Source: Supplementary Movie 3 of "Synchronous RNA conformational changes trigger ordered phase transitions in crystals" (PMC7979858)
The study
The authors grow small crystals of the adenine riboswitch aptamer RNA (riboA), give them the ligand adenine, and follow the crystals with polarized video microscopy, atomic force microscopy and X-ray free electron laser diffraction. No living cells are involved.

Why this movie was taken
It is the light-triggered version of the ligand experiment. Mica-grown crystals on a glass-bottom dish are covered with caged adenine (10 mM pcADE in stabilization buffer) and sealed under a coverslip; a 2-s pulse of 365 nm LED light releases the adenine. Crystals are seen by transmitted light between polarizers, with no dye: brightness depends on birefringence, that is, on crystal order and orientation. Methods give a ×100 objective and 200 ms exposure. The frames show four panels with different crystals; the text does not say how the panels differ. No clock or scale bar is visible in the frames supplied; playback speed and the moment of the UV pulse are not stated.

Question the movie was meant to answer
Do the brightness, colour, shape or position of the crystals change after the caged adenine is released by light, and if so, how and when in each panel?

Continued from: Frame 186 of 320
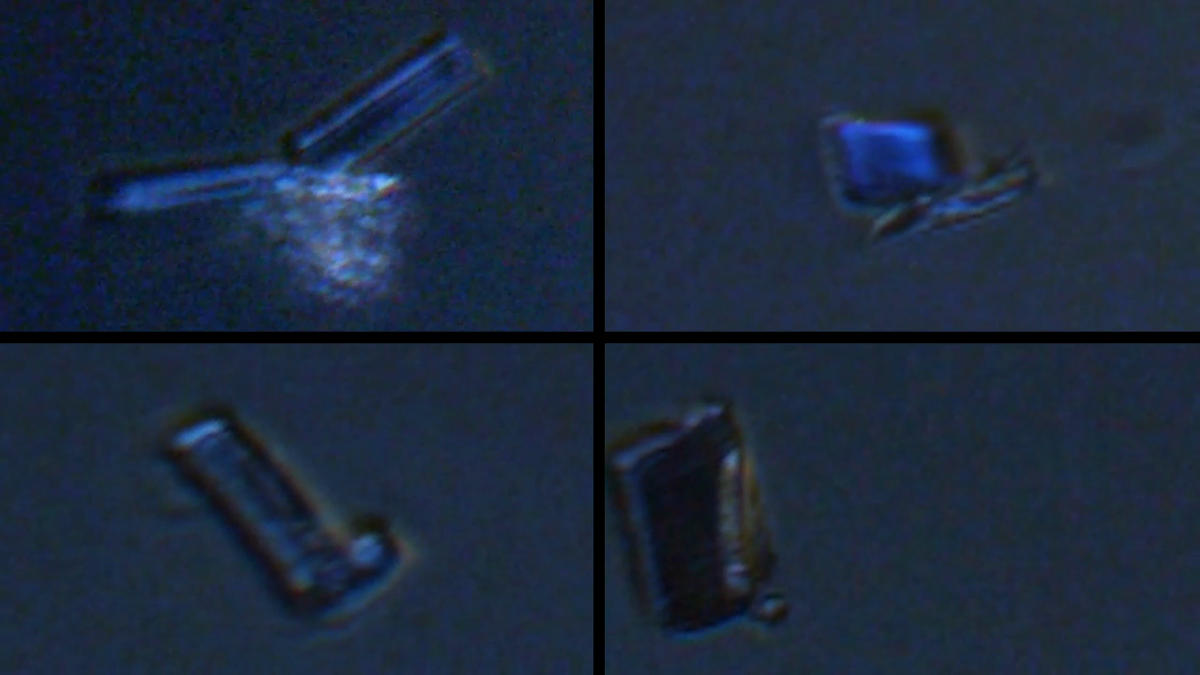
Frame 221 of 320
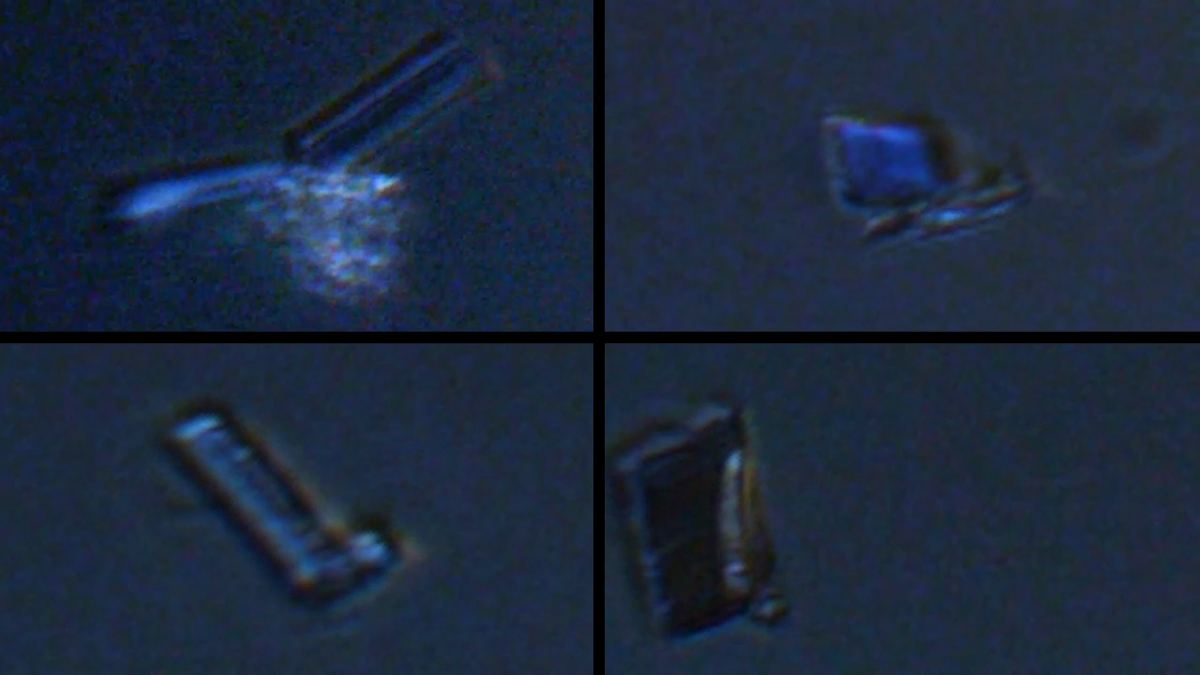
The RNA lattices are still repacking, now unevenly within single crystals. The level rod bends: its free end curves further round to nearly 20°, shortens slightly and stays bright, while its joined end stays anchored. One side has probably changed length more than the other, as when converted and unconverted layers are bonded together. The bend also fits the recovery of birefringence starting at the free end: that part has turned furthest from extinction, so it need not have reordered first.

The dark zone in the slanted rod reaches the far end, leaving it almost dark inside at nearly the same angle, so in-plane rotation cannot explain its dimming. In related riboA crystals, waves of falling birefringence starting at an edge or defect mark the first lattice transition [PMC8256710], and this rod behaves alike.

The block skews and shortens a little further, with no further loss of brightness. The longer dim crystal brightens again by nearly half and looks less patchy, perhaps as its domains converge; related crystals also regained birefringence as the new lattice settled. The darkest crystal's flank bows and faint lines cross its body, suggesting strain or domain boundaries rather than dissolution.

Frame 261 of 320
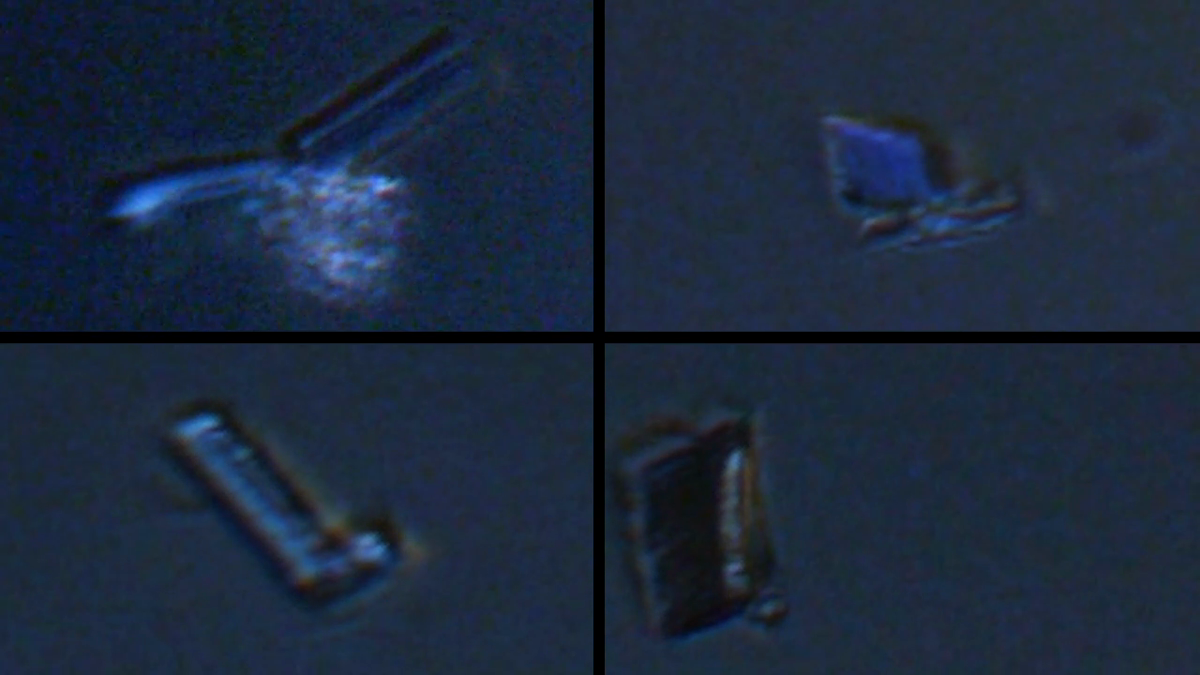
The RNA lattices make their last clear movements and then come nearly to rest after about frame 250, as if the cooperative switch has largely run and the crystals are relaxing accumulated strain. The block skews further toward a diamond outline at almost constant, even birefringence. Its molecules are therefore still ordered and probably sliding along shared planes.

The level rod's free end flexes and brightens until about frame 245, then holds its bend. That persistence suggests a lasting mismatch between its layers, with the anchored end unable to relax. The slanted rod stays dark inside and its far end and lower side grow fainter, with almost no change of angle; a weakly birefringent new packing would fit, but slow thinning or tilting cannot be excluded.

The longer dim crystal keeps its shape while its interior goes on brightening by about a tenth, so its molecules are probably still improving their order or alignment. In the darkest crystal, the bowed flank straightens a little near frame 230 and the lines across its body become less distinct, perhaps as domain strain eases.

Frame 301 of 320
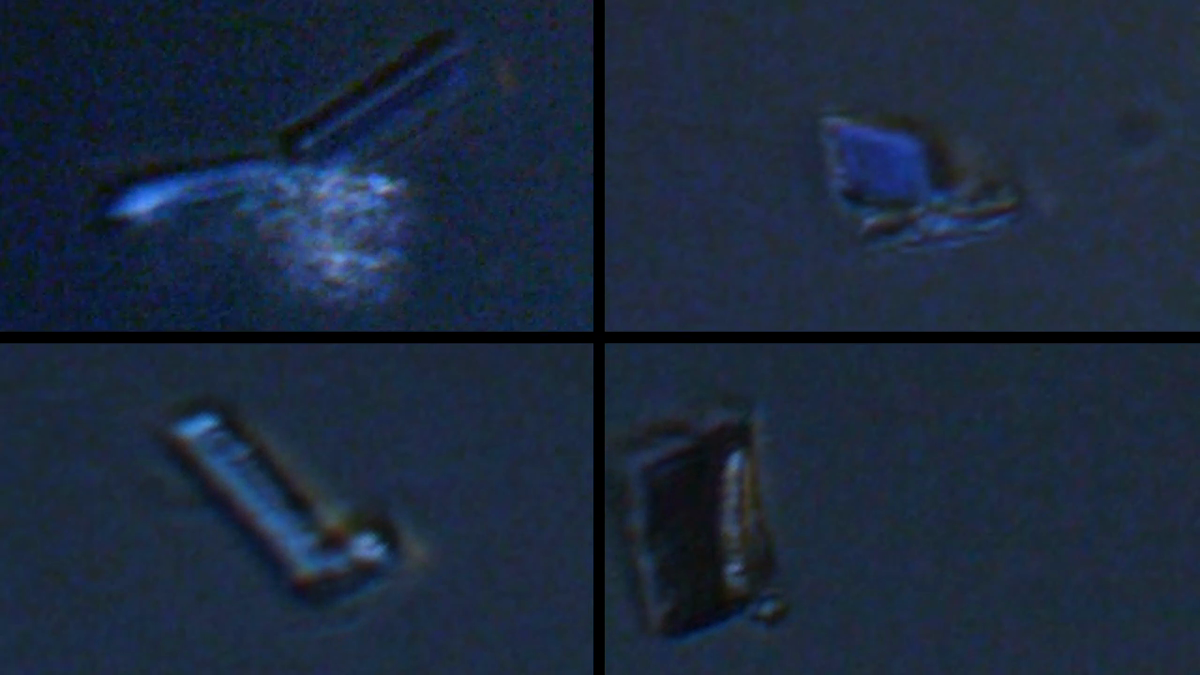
The RNA lattices have nearly stopped changing shape, so the cooperative conversion has probably run as far as it will on this timescale. The level rod keeps its bend and bright free end, with no further curling I can separate from measurement noise. The block holds a diamond outline with at most a trace more shear and stays evenly birefringent. The darkest crystal keeps its shape and interior, and the slanted rod stays dark, its lower edge perhaps a little fainter. The longer dim crystal is the exception: its outline is fixed but its interior brightens slowly, by about another tenth, as expected if molecules settle into a better-ordered lattice.

None of the crystals returns to its starting form or dissolves. That fits pockets that stay filled, with the new packing stable around them; removing the ligand reverses the change only over hours in related work [PMC8256710]. The lasting bend suggests that mismatched layers are locked in rather than merely lagging. A plateau does not prove full conversion, though: strained or anchored regions could be stalled partway, and birefringence cannot identify the unit cell.

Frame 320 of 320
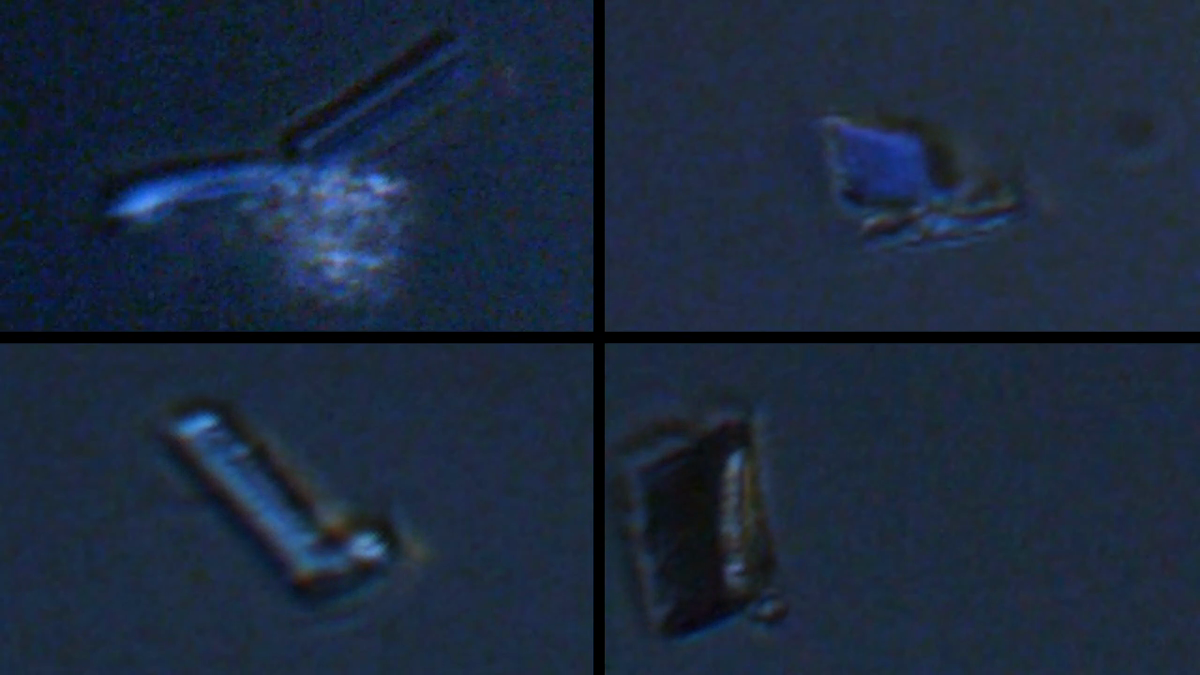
The RNA lattices end the movie almost at rest. The level rod keeps its bend and bright free end, its partner stays dark inside, the block remains an evenly birefringent diamond, and the two dim crystals keep their shapes; only the longer one still brightens by a few percent. The new states therefore persist while order survives, as expected if bound adenine stabilizes the new packing, although stalled, partly converted regions would look the same.

Taken together, the molecules held their packing through the flash and a lag, then changed length, angle and birefringence crystal by crystal, some overshooting and swinging back before slowing to this plateau. That course suggests binding is quick and collective yielding of lattice contacts is slow, with attachment and local nucleation probably setting each crystal's timing and final shape. The reversals would fit passage through an intermediate lattice but do not show one. These fields include no light-only control, so a delayed effect of the pulse or cage by-products is not excluded here; adenine as the cause rests mainly on the earlier diffraction work.

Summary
Adenine riboswitch RNA molecules pack through contacts that depend on their fold. From earlier work, adenine pairs with a junction uridine, moves the P1 helix, and takes the lattice from a monoclinic through a triclinic to an orthorhombic cell [PMC8256710].

Here the lattices looked intact with caged ligand until frame 24, when all fields saturated, probably from the uncaging pulse. They emerged ordered at frames 44–45. After a slight step at about frame 80, the block began to shear at about 95, as the longer dim crystal narrowed and the darkest one pushed a face outward. The level rod moved from about 118 and its partner dimmed from the joint soon after. Large changes ended by about 250, leaving only slow brightening of the longer crystal.

Playback is not uniform: until frame 53 each picture is held, mostly for about ten frames, so the flash cannot scale the rest. If every later frame is a separate 200-ms exposure, the lag was at least 8 s and the main changes at least 30 s. Related caged-ligand crystals switched after 12 s [PMC8256710] or 44–136 s [PMC9424638]. Fast binding followed by slow, cooperative repacking fits, but binding itself was not seen.

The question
Yes: brightness, shape and local position changed after the flash in every panel, with hue clearest in the longer dim crystal. The level rod swung to level and darkened by 138, swung back and rebrightened from 167, then bent (221). The slanted rod went dark from its joined end (about 125) to its far end (about 190–221). The block sheared into a diamond, shortened by about a fifth, briefly brightened (124), then dimmed (155–186). The longer dim crystal narrowed, brightened and narrowed further to 167, widened and dimmed (186), then brightened for good. The darkest crystal pushed out a face to 138, drew partly back, and bowed along its flank (221).

The answer is clear for what changed and its order, but partial for timing and cause: there is no clock, confirmed pulse time or light-only control.

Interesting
First, the level rod's brightness follows its swing, and it ends bent with its joint fixed (118–250). Rotation through extinction probably explains much of the dark spell; mismatched converted layers could cause the bend. The movements are certain, the causes moderate to low confidence. Rotating-polarizer imaging and microfocus diffraction across the rod would test them.

Second, three crystals reverse: the level rod swings back, the darkest crystal's face retreats, and the longer crystal narrows then widens. An intermediate lattice of different shape could do this, but so could tilting. Confidence is low. Three-dimensional imaging matched to time-resolved diffraction would separate these.

Third, the slanted rod darkens as a front from the end touching its neighbour, about ten frames after that neighbour changes. Strain may pass across the joint, or the joint may be a weak point; in related crystals the change often starts at a defect [PMC8256710]. The front is fairly certain, its trigger is not. Repeats with separated and joined rods, plus light-only and permanently caged controls, would distinguish these.

